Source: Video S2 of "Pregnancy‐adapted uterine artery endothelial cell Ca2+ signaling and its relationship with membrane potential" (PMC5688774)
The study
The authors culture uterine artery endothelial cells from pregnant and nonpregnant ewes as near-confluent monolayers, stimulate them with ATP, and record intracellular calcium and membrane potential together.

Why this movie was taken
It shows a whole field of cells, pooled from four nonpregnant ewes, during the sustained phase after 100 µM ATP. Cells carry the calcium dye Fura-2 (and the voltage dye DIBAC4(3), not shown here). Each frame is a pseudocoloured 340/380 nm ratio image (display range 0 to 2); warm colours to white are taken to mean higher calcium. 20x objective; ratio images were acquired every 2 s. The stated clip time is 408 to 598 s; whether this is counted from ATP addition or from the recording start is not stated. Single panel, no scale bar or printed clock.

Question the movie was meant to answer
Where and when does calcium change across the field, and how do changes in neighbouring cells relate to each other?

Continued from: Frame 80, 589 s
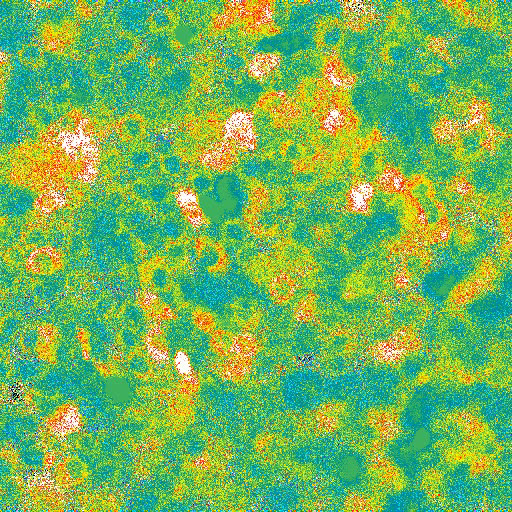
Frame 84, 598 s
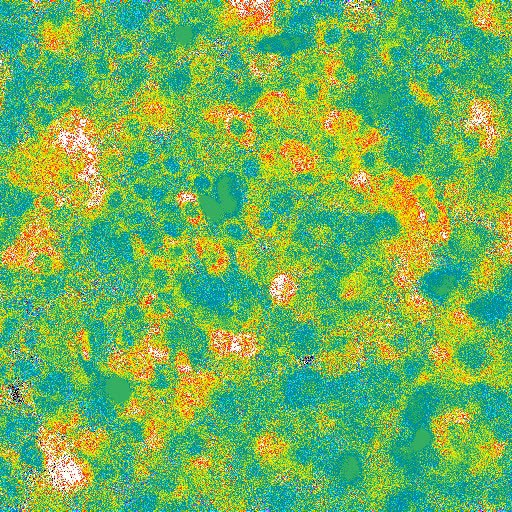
The local bursts keep cycling to the end of the clip. The crescent-marked cell floods its low-ratio disc at 593 s as the strip falls, and is a ring again by 598 s. It fires 32 s after its last burst and one update behind the strip, after six bursts in step. Slower IP3 or calcium transfer through gap junctions, or late IP3 receptor recovery, could explain the lag.

In the left group, the lowest cell again falls as the ringed cell below fills at 593 s, modestly favouring coupling. In the lower left, high Fura-2 ratio shifts to an adjacent cell, which bursts by 598 s. The ringed cell above the patch clears most of its disc within one update. Cells recruited around 470 to 490 s are mostly quiet again, although their level remains slightly above that at 408 s.

The ringed cell beyond the patch floods at 598 s while the cell touching the patch stays low. It has fired every 18 to 23 s since 426 s whether or not that neighbour was active, which suggests an intrinsic rhythm. Overall, out-of-phase oscillators with variable local coupling fit best; no wave crosses the field.

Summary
These nonpregnant-ewe endothelial cells respond to ATP with a sustained calcium signal, on which many cells superimpose repeated bursts. In earlier work, P2Y receptors and IP3 empty the ER, and later bursts need IP3 receptor release plus calcium entry. The rhythm here probably reflects release, SERCA uptake or extrusion, then receptor recovery.

At 408 s, scattered cells and small groups are already high. Bursting cells fire most often about every 18 s (middle half of intervals 14 to 27 s), out of phase, and mostly recover within one or two 4.5 s updates. From about 450 s, cells that had been quiet join in across the monolayer. The area with a high ratio (above about 1.3) grows from a tenth at 440 s to nearly a third at 500 s, then falls to about an eighth by 598 s. About three times as many cells burst per update at 472 to 500 s as before 445 s. This recruitment is scattered and has no travelling front. The upper left group and the core of the strip's bright spot stay high throughout. Bursting continues at 598 s.

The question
The movie answers this for place and timing. Bursts are recurrent and mostly confined to one cell or a few neighbours, within a slow rise and fall shared by much of the field. The onset of that rise shows no direction. In the companion recording from pregnant-ewe cells, the same analysis finds elevation sweeping from one corner to the opposite side over about a minute.

Neighbour relationships vary. On average, adjacent sites are barely more alike in burst timing than distant ones, but a few pairs are closely linked. The strip and crescent-marked cell fire together at 468, 486, 500, 522, 545 and 561 s, then one update apart at 589 and 593 s. The lowest left cell and the ringed cell below keep nearly opposite phases, for example around 490, 504, 545, 575 and 593 s. The ringed cells that fired together at 513 s had separated by 532 s. Weak, conditional coupling fits best, but matched rhythms or released ATP remain possible, and without a gap-junction block these recordings cannot identify the mechanism.

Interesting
First, low-ratio discs, probably nuclei, fill during bursts and clear afterwards (435, 513 and 571 s). Calcium may reach the nucleus and influence transcription. In cultured hippocampal neurons, Fura-2 work also found lower resting calcium in the nucleus than in the soma (PMC9795003). I am moderately confident of nuclear entry, but out-of-focus cytoplasm could contribute. Confocal imaging with a nucleus-targeted indicator would test this.

Second, the strip and crescent-marked cell stay in step for six bursts although the interval changes from 14 to 23 s, then slip after a wait of about 28 to 32 s. Keeping step through changing intervals argues for coupling or a common input, perhaps dependent on ER refilling. Confidence is moderate, limited by the coarse updates and a single pair. Faster recording, with Cx43 blocked or ATP degraded by apyrase, would separate coupling from a shared stimulus.

Third, quiet cells rise together between about 450 and 490 s and settle from about 545 s. Very low cells and dye-saturated patches change far less, so illumination or background drift is unlikely to explain most of it. A slow change in calcium entry, or ATP accumulating in the bath, could be the cause; the movie does not show which. Confidence is moderate that the rise is calcium and low for its cause. Entry blockers, apyrase and raw 340 and 380 nm traces would test it.

